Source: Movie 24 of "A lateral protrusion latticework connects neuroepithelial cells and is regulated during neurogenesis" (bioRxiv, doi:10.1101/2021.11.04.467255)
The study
The authors label scattered neuroepithelial cells by electroporating the chick neural tube at stage HH10-12, culture explants at HH17-18, and film the cells' apical endfeet and the protrusions that extend from them sideways within the tissue.

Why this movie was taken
It is one of three drug-test movies (DMSO control, latrunculin-A, Taxol); the movie legend gives Movie 24 as latrunculin-A. Explants were incubated in 1 µM latrunculin-A, which binds free actin and depletes the pool available for filaments, for one hour before imaging. The view is enface, from the apical (lumen-facing) surface. The single greyscale channel is pm-eGFP, a plasma membrane marker; expression is mosaic, so unlabelled cells fill the dark areas. Frames are maximum intensity projections of deconvolved stacks (usually 10 sections, 0.5 µm apart), acquired every 5 s. The printed clock runs from 00:00 to 15:00, consistent with min:s. One panel; no scale bar is visible.

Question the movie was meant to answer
How do the shape and movement of the endfoot membrane and its protrusions behave over time in the presence of latrunculin-A?

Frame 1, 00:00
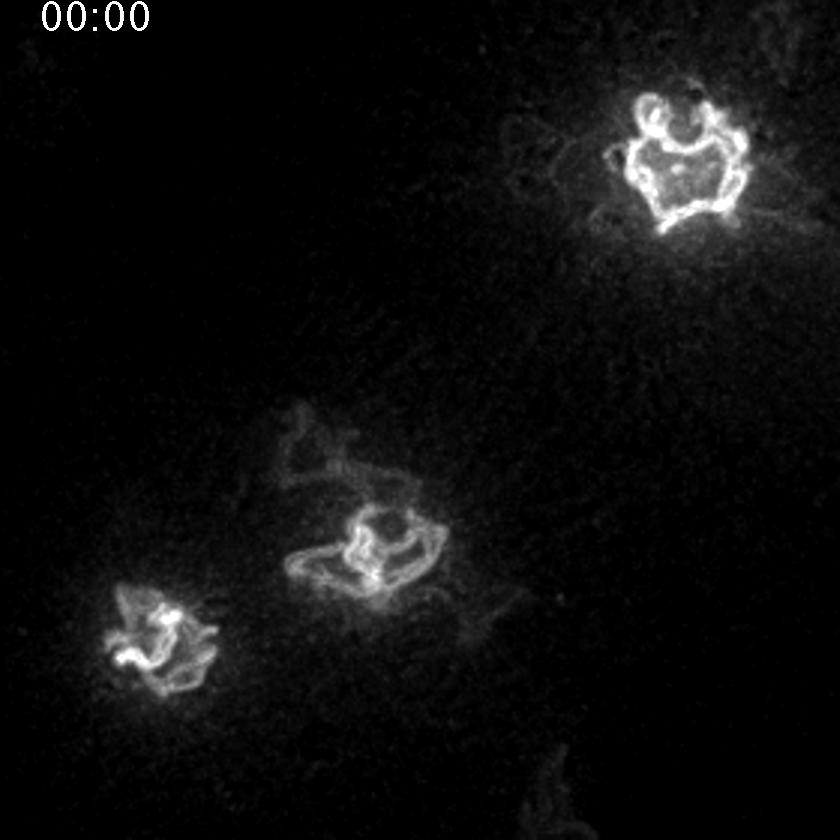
Each bright outline is the apical endfoot of a neuroepithelial cell, the narrow tip with which this elongated, pseudostratified cell reaches the lumen. Pm-eGFP marks the plasma membrane of scattered cells, and their unlabelled neighbours fill the dark space between them. In this epithelium, adherens junctions backed by an actomyosin belt normally hold endfeet together and under tension, while actin polymerisation typically drives thin or sheet-like protrusions between neighbouring cells. Latrunculin-A sequesters actin monomers, so filaments that turn over cannot be replaced; in earlier chick explants, 15 minutes of it cut apical actin and junctional N-cadherin and shrank endfeet (PMC5653239). The test is which shapes and movements persist without that supply.

After an hour in drug, the three brightest endfeet are still distinct and bounded by membrane. The largest has scalloped, inward-curving edges, sharp corners and rounded membrane loops around its rim; the lower two look folded, with overlapping outlines. Concave edges and corners are not themselves a drug effect, because endfeet in the companion movie that should be the DMSO control have them too. There, however, thin processes about as long as an endfoot is wide run between cells, and none leaves the bright endfeet here. The folds could be buckled or blebbing membrane, or sub-apical membrane seen through the projection.

Faint threads and loops extend sideways from the largest endfoot, and broader faint outlines lie beside the middle one. These may be surviving protrusions, deeper parts of labelled cells or weakly labelled neighbours; a single frame cannot show whether they move.

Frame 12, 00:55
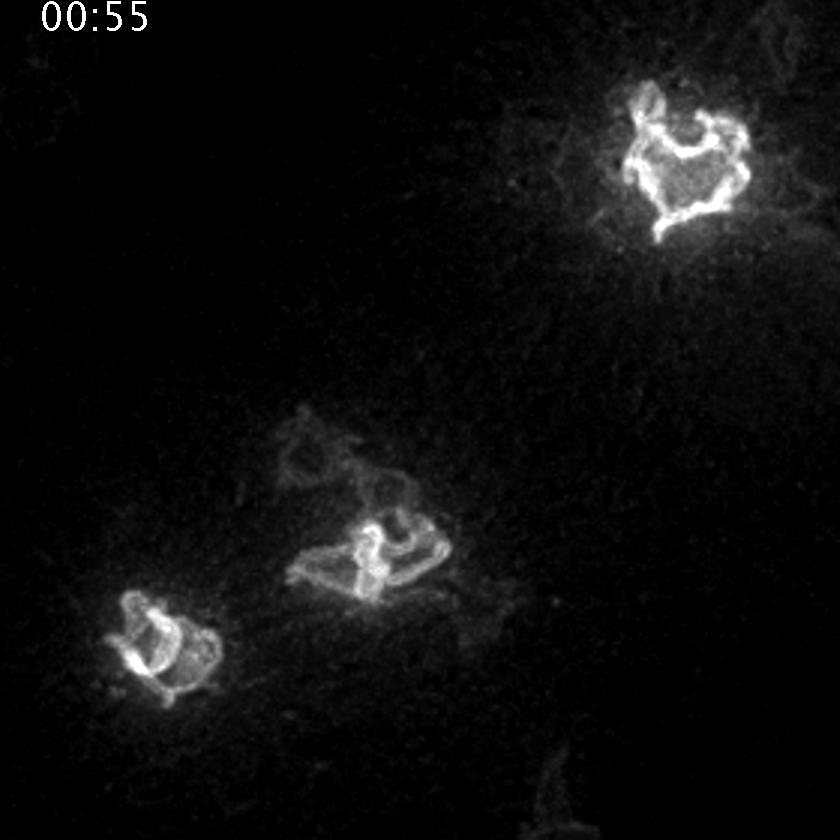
The endfoot membranes keep remodelling within a minute despite the drug, but each endfoot holds its place. The lower-left endfoot changes most: its jagged right-hand folds give way over about half a minute to a smooth, rounded bulge, while the bright curved fold across its middle persists. In the largest endfoot, the rounded loop at its upper left stretches outward, the small loop on its left flank is lost, and the lower corner draws into a short spike. The middle endfoot's central loop narrows into a dense bright band.

Rounded bulges fit membrane pushed outward by internal pressure where the actin cortex is weak. The lower-left bulge is much fainter than the curved fold beside it, however, and in this tissue lateral protrusions arise as sheets beneath the junctions. It could therefore be a sub-apical sheet spreading, rather than a bleb; residual actin, which this dose may not abolish, or movement of unlabelled neighbours could also reshape it. The faint sideways extensions near the middle endfoot stay roughly in place, their edges shifting slightly, with no clear net advance.

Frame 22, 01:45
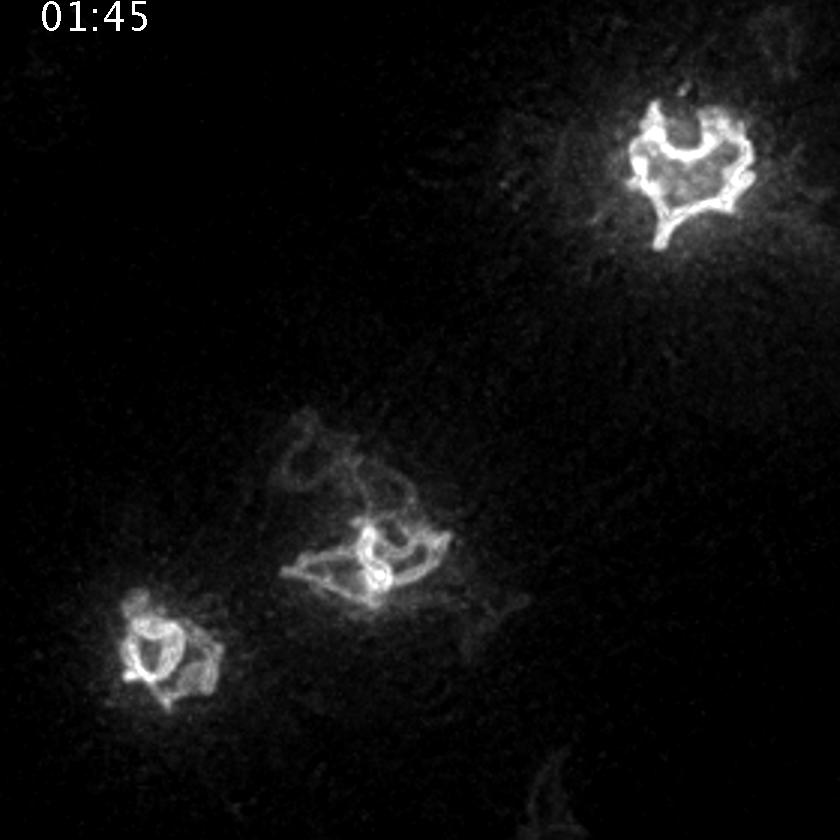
The endfeet keep swapping rounded bulges for pointed, inward-curving contours, so their membrane swellings are transient. In the largest endfoot, the loop at the upper left shrinks over about 25 s and leaves a narrow peak by 01:45. The lower spike lengthens and thickens while the edges beside it stay concave. The rounded notch between the two upper lobes persists, its sides now steeper. This shape would fit corners held by remaining adhesions while unlabelled neighbours press in between them, so the spike may be drawn out passively rather than pushed by actin polymerisation.

Loss of the loop fits a bleb being pulled back, which in other cells needs a rebuilt actomyosin cortex; some contractile actin may therefore survive this dose, although membrane recoil or refolding could look similar.

In the lower-left endfoot, the earlier smooth bulge becomes angular and the curved fold closes into a ring. The faint extensions beside the middle endfoot persist and change outline, without clear net outgrowth.

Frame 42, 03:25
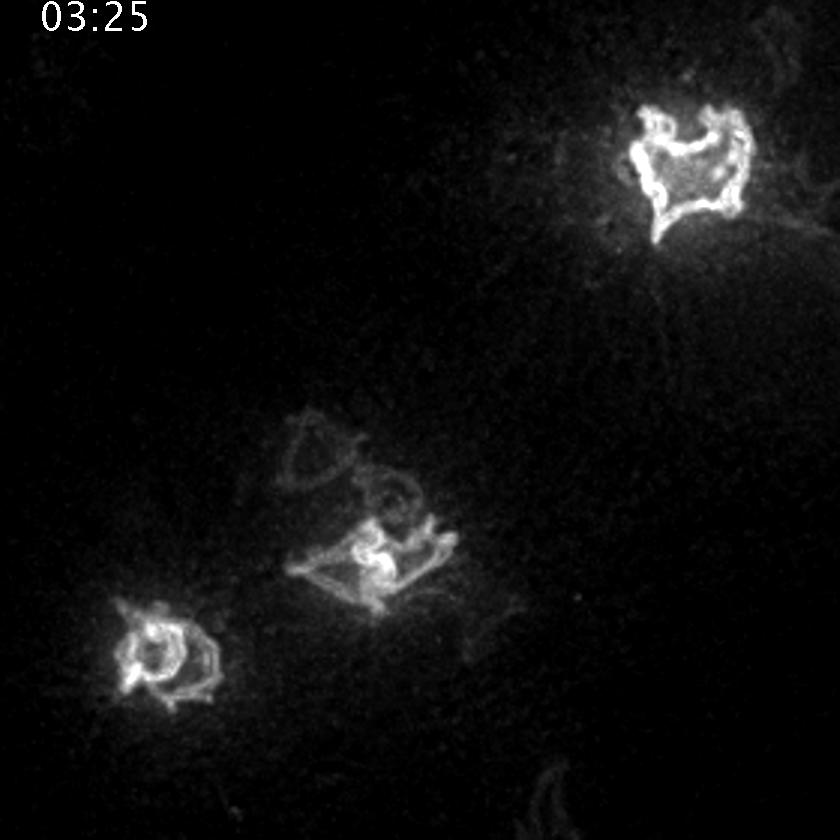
The endfeet continue to reshape without progressive collapse, so some restoring force persists in the drug. In the lower-left endfoot, the angular right side rounds into a smooth bulge by about 02:30 and holds for over half a minute, then becomes slightly more angular by 03:25. This second swelling of the same side shows that the site yields repeatedly. A locally weak cortex, a neighbour alternately pressing and withdrawing, or a sub-apical sheet spreading and folding back would all look like this. The inner ring opens on its left and closes again, while a blunt knob above it becomes a pointed process.

In the largest endfoot, the upper-left peak extends into a looped finger by 02:20, then shortens and curls by 03:25. The lower spike persists without clear further growth, consistent with a tethered corner. The middle endfoot's central band coils into stacked loops, probably slack or folded membrane.

The faint extension beside it is not lost: its far part becomes a clearer triangle and its near part rounds around a small inner ring. It changes shape without sustained outgrowth; whether it is a protrusion, a weakly labelled neighbour or deeper membrane remains unresolved.

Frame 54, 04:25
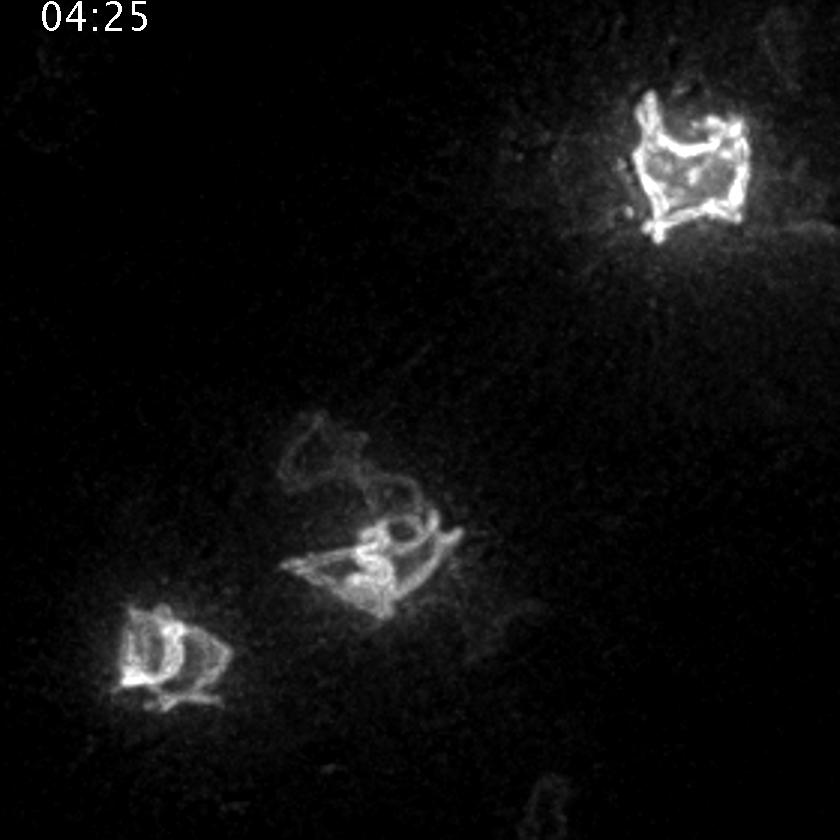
The largest endfoot shows that finger-like extension can still recur after more than an hour in latrunculin-A. Its upper-left finger, curled at 03:25, straightens by about 03:40, broadens and splits at its tip around 04:05 and is a longer, thicker finger by 04:25, having gained about a sixth of the endfoot's width in a minute. Residual filaments or pressure-driven membrane flow could drive this; the membrane label cannot separate them. The opposite lobe curls over the notch between them. The lower spike blunts mainly because the edge beside it flattens, while its tip stays nearly in place, supporting a tethered corner released from some of its neighbours' indentation.

In the lower-left endfoot, the inner ring opens into a curved band, and the right-hand bulge draws out to a point by 04:25, so that swelling again proves transient. Below that point a thin spur grows outward from the lower-right corner at about 04:20, so thin processes can still form here too. The middle endfoot forms a small closed loop between its coiled band and right-hand prongs, probably slack membrane refolding.

The faint extension beside it loses its triangular outline and broadens without net outgrowth, so its membrane remains deformable, but this does not demonstrate protrusive growth.

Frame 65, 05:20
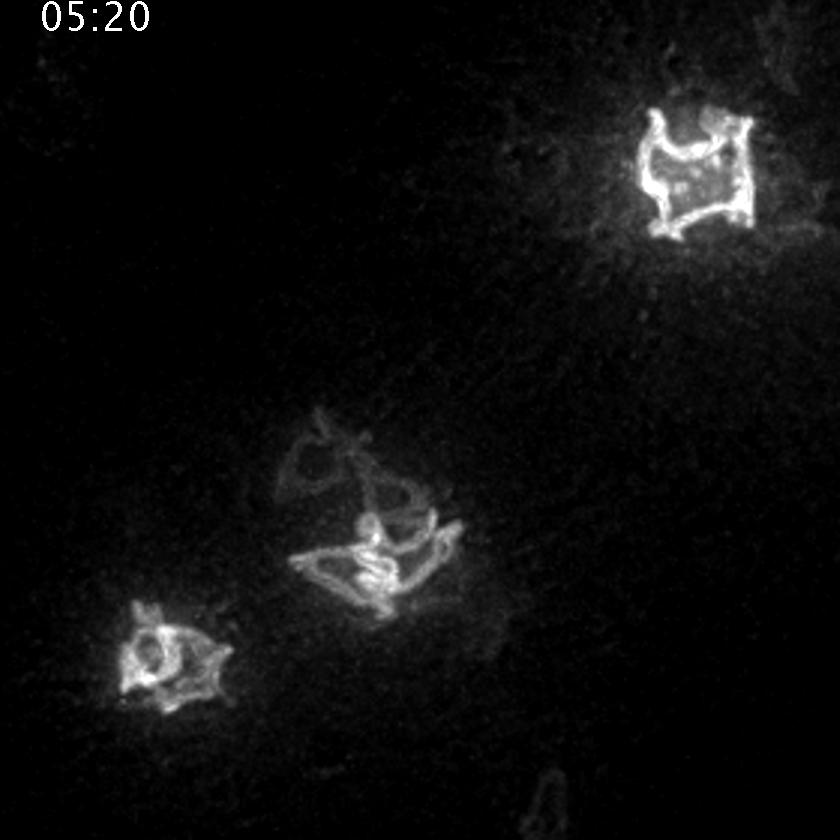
The largest endfoot withdraws its upper-left finger again, so this corner cycles between extension and shortening rather than growing steadily in latrunculin-A. The finger is longest at about 04:30, hooks and shortens by 05:00, sharpens and lengthens briefly to 05:10, then is a stubby peak by 05:20. Residual contractile cortex or elastic membrane recoil could draw it back. The opposite lobe's curl crumples around 04:55 and resolves into a sharp corner by 05:20, with a fainter rounded patch in the notch, possibly a small bleb or folded membrane seen face-on. The lower spike collapses into a broad foot as the flank above it indents, so that corner stays anchored while its tip remodels.

In the lower-left endfoot, the curved band closes into a ring again, a short forked process at the top thickens, and the right side becomes concave between two thin points, the upper one drawn out by 05:15. The middle endfoot's small loop opens into a cup beside a rounded knob, fitting slack membrane refolding.

The faint outline beside it rounds up by 04:55, and a curled stub at its apex then straightens into a thin process by 05:15. This is a clear outgrowth of a fine process in the drug, although a small one.

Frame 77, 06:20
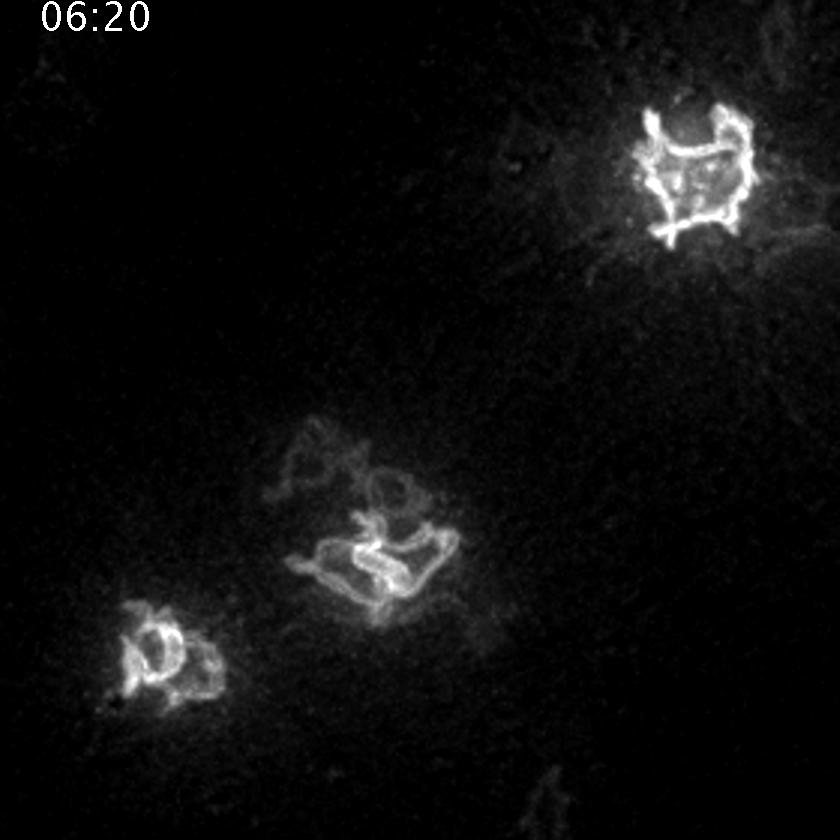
The endfeet still form both rounded swellings and thin processes in latrunculin-A. The lower-left endfoot repeats its earlier behaviour: its pointed, concave right side fills out by about 05:45 and is roundest at 06:05–06:15, another swelling on the same side, before its contour begins to square off. That recurrence marks a persistently deformable site, whether through weak cortex, a withdrawing neighbour or a sheet spreading beneath the junctions. Its inner ring persists, while the forked process above flattens and broadens, then forks again.

In the middle endfoot, the left arm thins and reaches outward until about 06:05, then swells as its tip begins to draw in. Membrane may be shifting from the tip into the broader arm. The central coil opens into an elongated loop.

In the largest endfoot, the patch in the notch resolves into a short inward-leaning process by 05:50, then a loop at the corner by 06:20, so it was probably folded or protruding membrane. Small spurs come and go along the left flank, leaving it frayed. The upper-left peak stays short.

The faint outline beside the middle endfoot loses its apical process by about 06:05, while a round-tipped tail grows from its opposite corner from about 05:25. Both fit fine lateral protrusions that extend and withdraw over tens of seconds, though membrane moving in depth could contribute.

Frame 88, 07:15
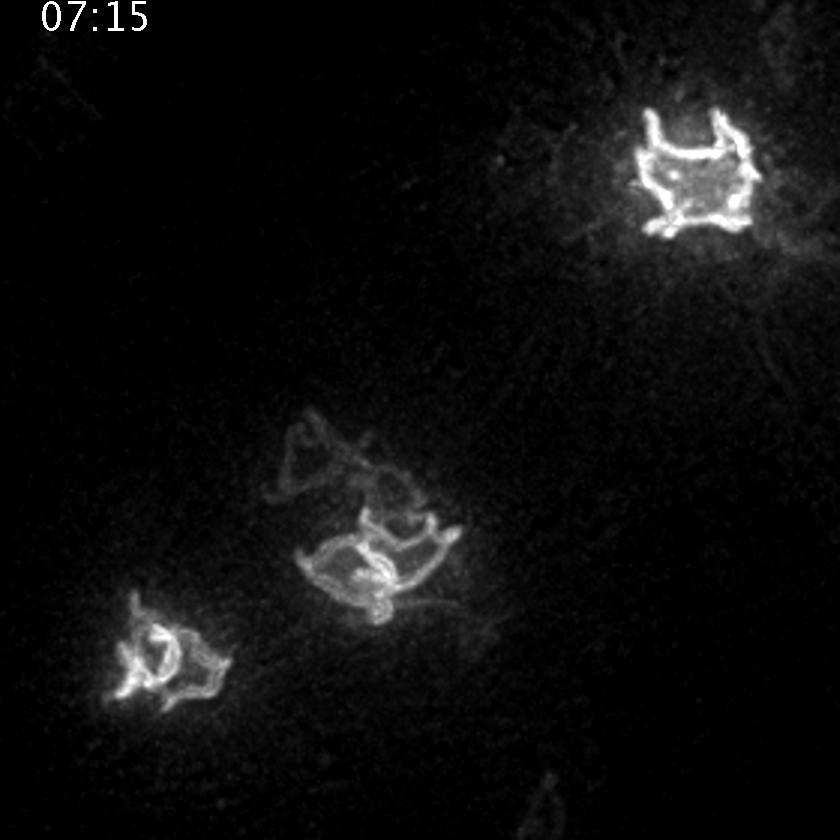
The endfeet draw much of their outline into taut, concave edges between sharp corners, so latrunculin-A has not stopped their membranes pulling straight again. In the largest endfoot, the corner loop curls until about 07:00, then opens within roughly 10 s into a straight process matching its opposite peak. The lower edge arches inward early and its corners splay outward, while the frayed left flank first smooths, then notches. Arcs between fixed corners fit unlabelled neighbours bulging inward against adhesion-held points; residual cortical tension could contribute. The middle endfoot develops a similar arc between two prongs, but its left arm rounds out into a lens as its tip withdraws by about a tenth of the endfoot's length from its farthest reach.

The lower-left endfoot's right side changes back and forth: pointed at 06:35, rounded again at about 06:50, square by 07:05 and pointed by 07:15. Its forked process becomes one upright spike by about 07:05.

The faint outline regains a triangular shape and keeps its lower tail, straightest and thickest around 06:35. Its apical process reappears at 06:25–06:35, is lost by 06:45 and emerges again from 07:05, so this cell still makes and withdraws fine processes. A thin thread beside the middle endfoot's base becomes clearer, but may be membrane shifting in depth rather than new growth.

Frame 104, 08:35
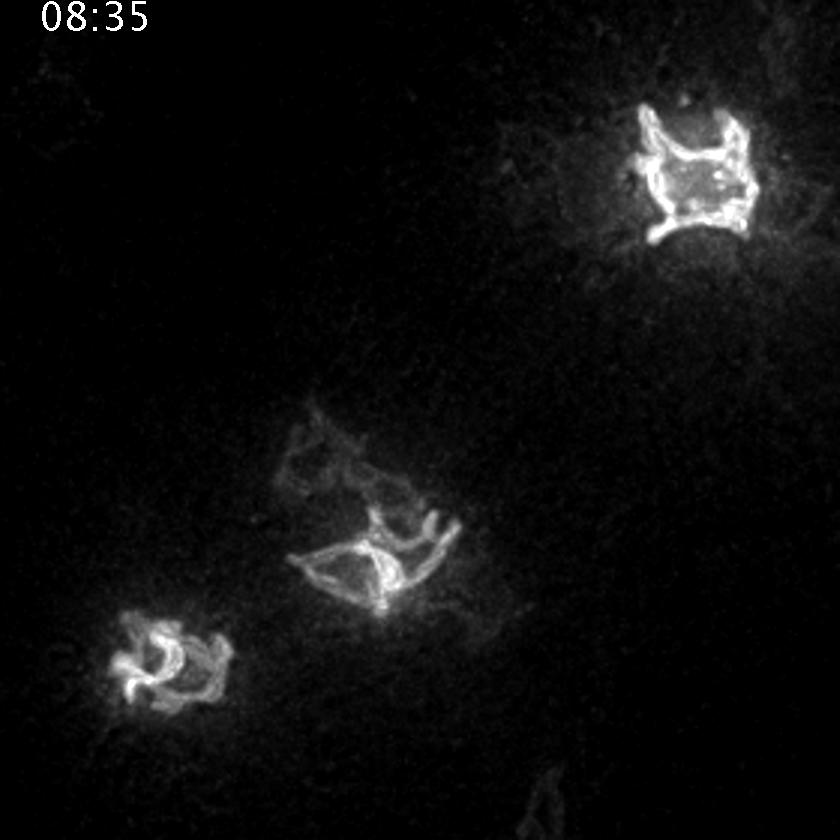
The endfeet hold their corners while the membrane between them remodels, so anchorage outlasts any single process in latrunculin-A. In the largest endfoot, the upper-left process lengthens by 07:40 and stays long until about 08:15, then broadens at its base into a narrow looped wedge by 08:35. Its partner leans inward by 07:30, hooks into a small loop around 07:55 and ends broad and folded. Paired spurs at the lower-left corner resolve into one thick spike by 07:55, while the lower edge goes from nearly straight to arched. Slack membrane gathering at fixed points under neighbour pressure could do this, though residual actin might contribute. A ridge crosses the interior around 08:10–08:20, then gives way to bright spots, probably a transient membrane fold.

The middle endfoot's left arm tapers to a sharp tip. The lower-left endfoot's upright spike is replaced by a blunt lobe, and its right point broadens without repeating the full smooth bulge.

The faint outline's apical process lengthens by 07:30 and is held past 08:30, set off from the body by a deepening indentation, while its lower tail is taken back into a rounded corner by about 08:00. One fine protrusion can therefore persist for a minute while another withdraws. The thread near the middle endfoot's base loses definition, so it showed no sustained growth.

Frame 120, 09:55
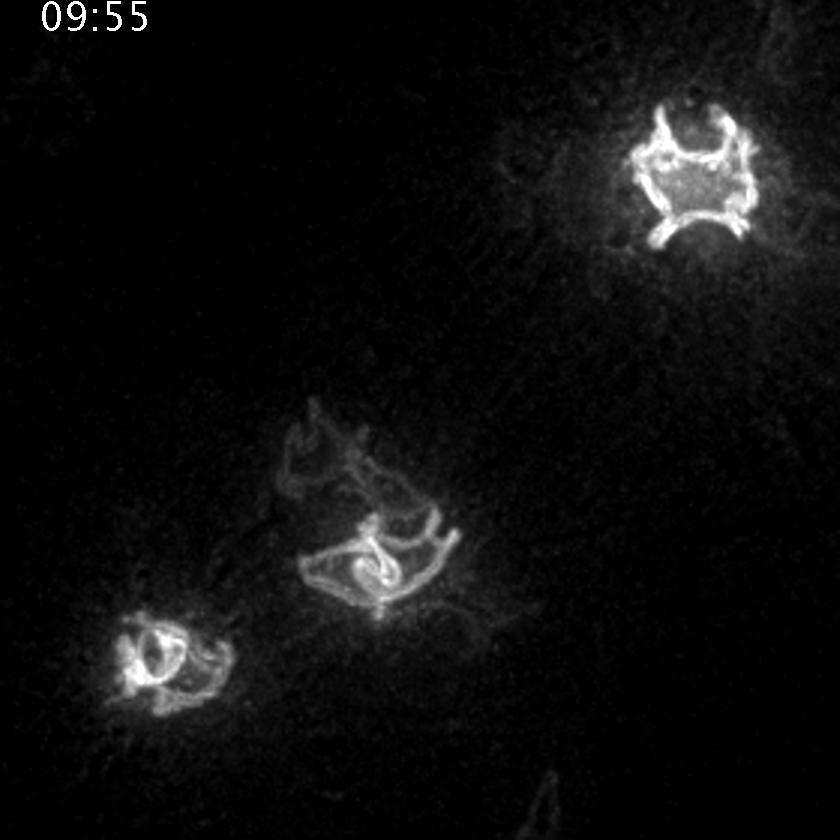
The largest endfoot's two upper processes remodel separately, so each behaves as a local structure rather than following a contraction of the whole endfoot. The left one shortens into a blunt knob by 08:50, is an upright finger by about 09:05, splits at its tip around 09:20, then shortens and regrows by 09:55. Its partner curls and is longest at about 09:25–09:35, when the left one is short, then leans inward by 09:55. Residual filaments or slack membrane could do this. The lower edge arches more deeply late on while its corners stay splayed, again fitting a neighbour bulging between anchored points. The left flank folds and frays before smoothing.

In the lower-left endfoot, a thin horn stands at the upper right around 09:20; the inner ring recloses by about 09:40, and the right edge rounds again, only partly, with its top still folded. The middle endfoot's central band coils into a spiral, probably slack membrane refolding.

The faint outline's apical process remains prominent to about 09:05, shortens by 09:30 and sharpens again by 09:55, so it cycles without net advance over this interval. The thread near the middle endfoot's base is clear again, so its earlier blurring was probably a change in depth, not loss.

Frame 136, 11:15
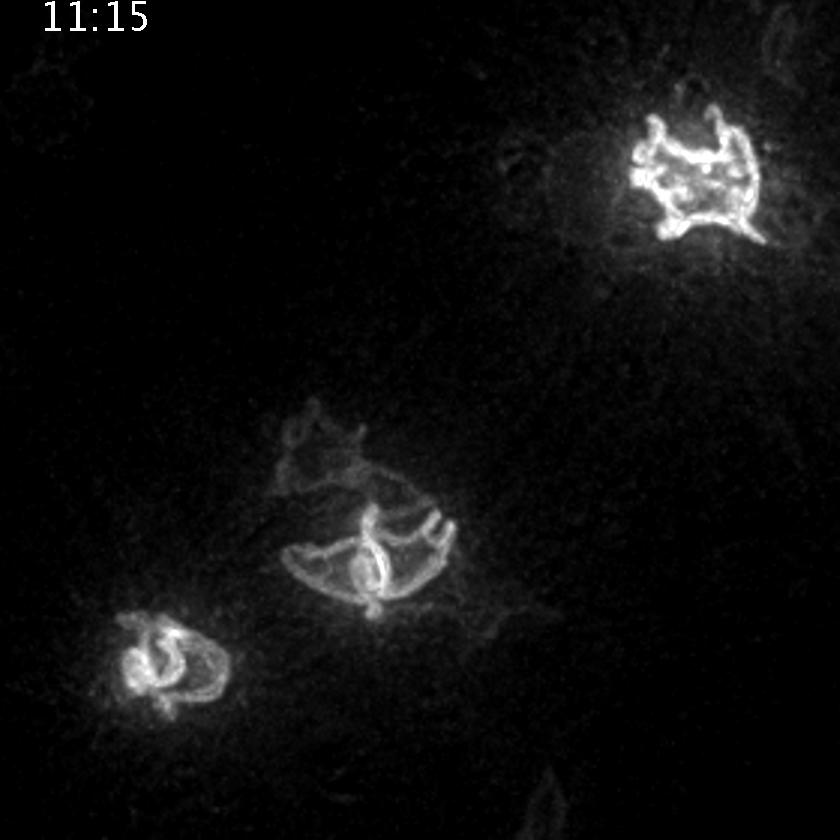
The endfeet can still extend corners in latrunculin-A. The largest draws its lower-right corner from a blunt stub at 10:35 into a thin, tapered spike by 11:15, with most of the lengthening after 11:00, while the opposite corner shortens into a knob and the arch between them flattens. Its left flank buckles into spurs and then rounded knobs, and bright spots and bars persist inside its outline from about 10:35. These are probably folds or internalised membrane, which the projection cannot separate. Local release and gathering of slack membrane could explain this, as could residual actin.

In the middle endfoot, the spiral resolves into a straight band beside a closed loop. Its left arm first blunts and draws in by 10:25, then tapers and reaches outward by about an eighth of the endfoot's length, ending with a rounded tip by 11:15. This tip is therefore mobile, not held by a fixed adhesion.

The lower-left endfoot's ring opens, and its right side goes from angular to a full smooth bulge after 11:00, supporting a recurrently yielding site. The faint outline puts out its lower tail again from about 10:30, while its apical process merges into a peak; this tail too is a short, renewed outgrowth.

